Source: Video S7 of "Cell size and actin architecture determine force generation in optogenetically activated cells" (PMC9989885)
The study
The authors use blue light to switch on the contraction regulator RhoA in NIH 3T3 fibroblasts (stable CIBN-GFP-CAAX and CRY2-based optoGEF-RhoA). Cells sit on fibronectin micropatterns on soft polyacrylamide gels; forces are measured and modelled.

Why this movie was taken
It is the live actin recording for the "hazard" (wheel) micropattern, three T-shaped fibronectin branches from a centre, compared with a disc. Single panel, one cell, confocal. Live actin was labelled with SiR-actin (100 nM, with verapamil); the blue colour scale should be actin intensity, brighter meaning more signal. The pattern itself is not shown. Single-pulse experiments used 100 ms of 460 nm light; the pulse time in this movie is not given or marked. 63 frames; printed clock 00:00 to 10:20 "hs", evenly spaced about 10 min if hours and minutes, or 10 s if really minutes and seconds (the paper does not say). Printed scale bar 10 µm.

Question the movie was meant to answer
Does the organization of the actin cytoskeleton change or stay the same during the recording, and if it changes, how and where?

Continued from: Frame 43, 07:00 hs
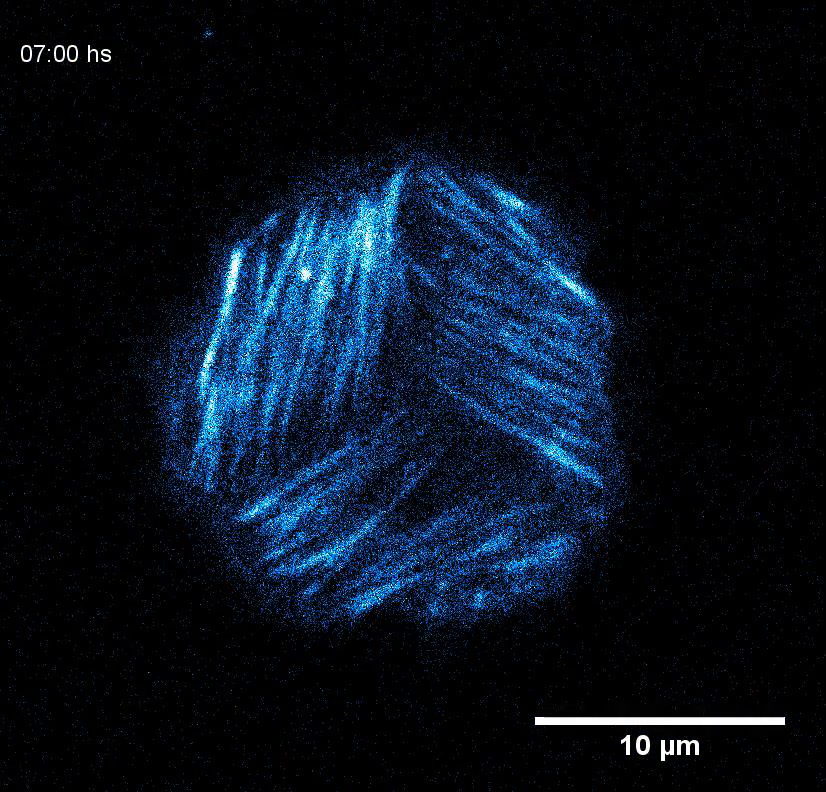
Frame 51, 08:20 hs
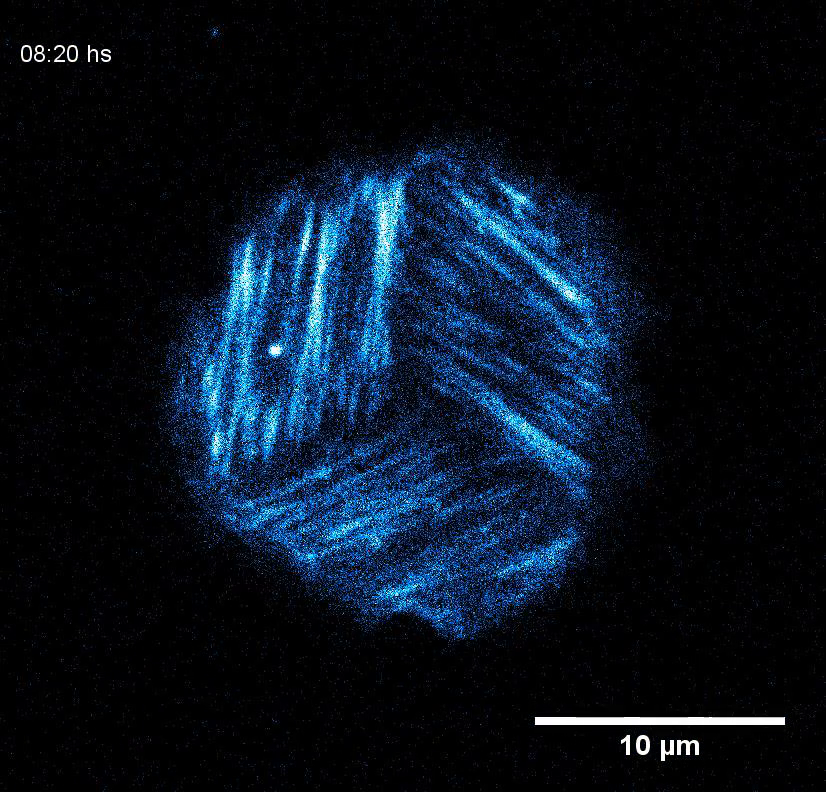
The fibroblast is gathering fan strands into fewer, thicker bundles while the inner-border bundle of the opposite family loosens and re-forms. The fan's border bundle was compact at 07:10 and broad by 07:30–07:40. It then narrowed to a straight, bright bundle by 08:10–08:20, while mid-sector strands also thickened, leaving clear gaps, and the whole family steepened by about 5–7°. The opposite bundle split into parallel strands around 07:50 and is thick again now. Myosin and crosslinkers are probably repeatedly compacting strands along the same spokes.

The third family swung about 20° to a shallower angle from 07:20, lay flattest around 07:40–07:50 with one group curving into the corner shared with the fan, and was still turning back at 08:00. It has since regained most of its oblique slant. Such recovery suggests that adhesions restrict the orientations fibres can hold, and the fan's opposite turn shows that sectors rotate independently. The notch in the third family's free edge closed to about 0.5 µm by 07:20, reopened at 07:30 and has since stayed mostly shallow.

The sectors hold. The borders' similar compaction is not clearly a RhoA step, since both were also compact at 07:10.

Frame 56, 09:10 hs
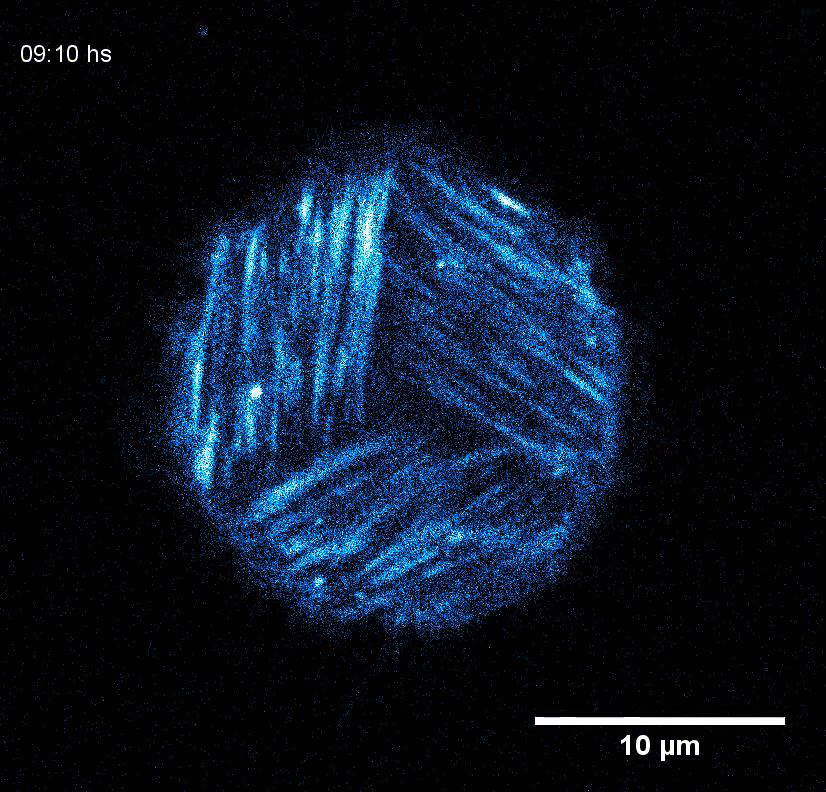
The fibroblast is loosening the opposite family's thick bundles while keeping the fan's border bundled, so the two borders' similar compaction at 08:20 was not lasting coordination. The opposite family's inner-border bundle thinned from 08:30 and had become faint parallel strands by 08:50. Its bright outer bundle also dispersed. In the fan, the thick mid-sector bundle broke up by about 08:40, but actin near the top corner stayed concentrated in closely spaced border strands.

By 09:10 the third family has a curved bundle along its inner border, starting near the corner it shares with the fan. All three borders have thus held bundles at different times, which fits spokes acting as lasting anchors while myosin and crosslinkers gather strands locally.

The free-edge notch was lined by a curved bundle at 08:50, probably a contractile arc across a non-adhesive gap, then filled by 09:00 as the edge re-spread. The three orientations remain, and such opposing local changes show no clear cell-wide RhoA step.

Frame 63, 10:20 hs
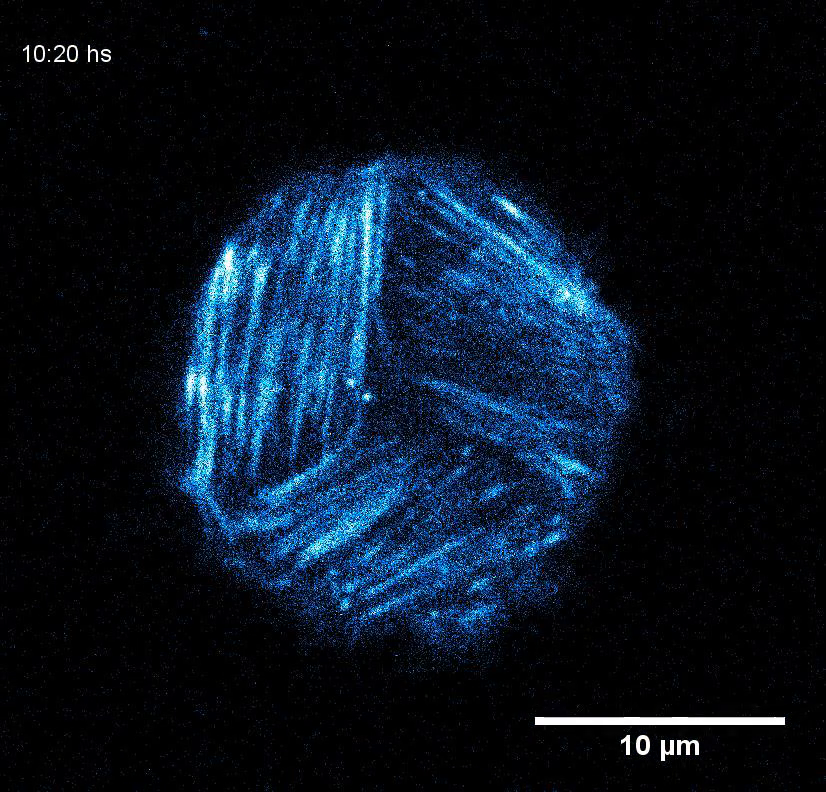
The fibroblast ends the recording with its three sectors intact, although the fibres within them keep exchanging. The opposite family changed most. Its long strands still spanned the sector at 09:40, but by 10:00 the middle had thinned, leaving a bright edge bundle and a separate inner group. That group swung to a shallower angle at 10:10 and partly recovered by 10:20, so adhesions probably limit reorientation without fixing each strand.

The fan built a strong outer bundle by 10:00, while the third family's curved border bundle loosened and a thick mid-sector bundle formed by 10:20. A thin strand now curves from the fan's inner border into the third family, suggesting the sectors can connect mechanically, though overlap is possible. The free-edge notch reopened by 09:20, refilled by 10:00 and reappeared at 10:10, so that edge keeps retracting and re-spreading. Small bright spots are also more numerous than before, perhaps actin clumps or dye taken up into vesicles.

Overall, the sector layout and its corners persist, but the fibres end tilted from their starting directions, by about 13° in the fan and 20–25° in the other two families, all in the same rotational sense. Without the pulse time or force data, neither this tilt nor any change in tension can be tied to RhoA.

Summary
The fibroblast is held by integrin adhesions, probably along three fibronectin spokes, and its stress fibres form three families in the sectors between them. Myosin II and crosslinkers probably gather strands into bundles while actin turns over. From 00:00 to 02:00, bundles ran roughly corner to corner, forming a triangle, while strands merged, split and faded. Then the families tilted in the same rotational sense and became arrays of parallel strands. The fan and the opposite family turned together, by about 15° and 20°, between 02:00–02:10 and 02:50. The third family turned about 20° and finished by 03:50. The borders between sectors stayed about 120° apart and the outline did not rotate, so fibres turned within a fixed frame, each family coming to lie more nearly along one neighbouring spoke. The opposite family kept its tilt. The fan swung back by 04:30 and steepened again after 07:20; the third flattened by about 20° from 07:20 to 08:00 and recovered. Bundles kept compacting and loosening, especially along sector borders, and the third family's free edge retracted and re-spread. I saw no abrupt, cell-wide contraction: the cell kept an area of about 290–300 µm².

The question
The movie answers partly. The three-sector organization stays the same throughout, but the organization within it changes: converging, corner-to-corner bundles (00:00, 01:30) became tilted, parallel arrays (04:00), which remain at 10:20. Net tilt is about 13° in the fan and 20–25° in the other two families. Bundle thickness and position change locally at all times. The disc recording of the same study, by comparison, keeps one main fibre axis, within about 15°, for nearly 14 hours. The main tilt took 40 min in two sectors and longer in the third, so it does not look like the direct result of one pulse. The missing abrupt step is weak evidence about RhoA, however: in this study's force recordings a single-pulse response peaks in 2–3 min and relaxes over 6–8 min, so at 10 min per frame it could fall between two frames. The pulse time is unmarked, tension was not measured, and actin signal fell and rose slowly without a jump that could mark a pulse. One cell without an unilluminated control cannot establish generality.

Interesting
1. The three families tilted with the same handedness, counter-clockwise as displayed (02:10–03:50). This could reflect intrinsic actin chirality. In human foreskin fibroblasts on circular islands, radial fibres tilt counter-clockwise, and formins at focal adhesions are proposed to drive it (PMC6432717). Those are radial fibres, and the side from which this cell is viewed is unknown. I am confident of the tilt, which is not rotation of the cell, but unsure of its cause. Test: image labelled fibronectin with actin, score handedness in many cells with and without light, and inhibit formins.

2. Bundles re-formed along all three sector borders (fan 05:40 and 08:20, opposite family 06:40 and 08:20, third family 09:10), with the fan's usually strongest. Spokes may favour bundle assembly by concentrating adhesions. Recurrence is clear; the mechanism is a guess. Test: image paxillin and myosin light chain with actin, and vary spoke width.

3. The third family's free edge held a notch at one fixed place midway between two corners, about 1 µm deep for much of 04:00–07:00 and deepest, 1.7 µm, at 05:50. It later closed and reopened (07:20–07:30, 09:00–09:20, 10:00–10:10). This suggests competition between arc contraction and protrusion where adhesion is weak. I am fairly sure of the recurrence, less so of the cause. Test: edge kymographs with the pattern visible, and low-dose ROCK or Arp2/3 inhibition.

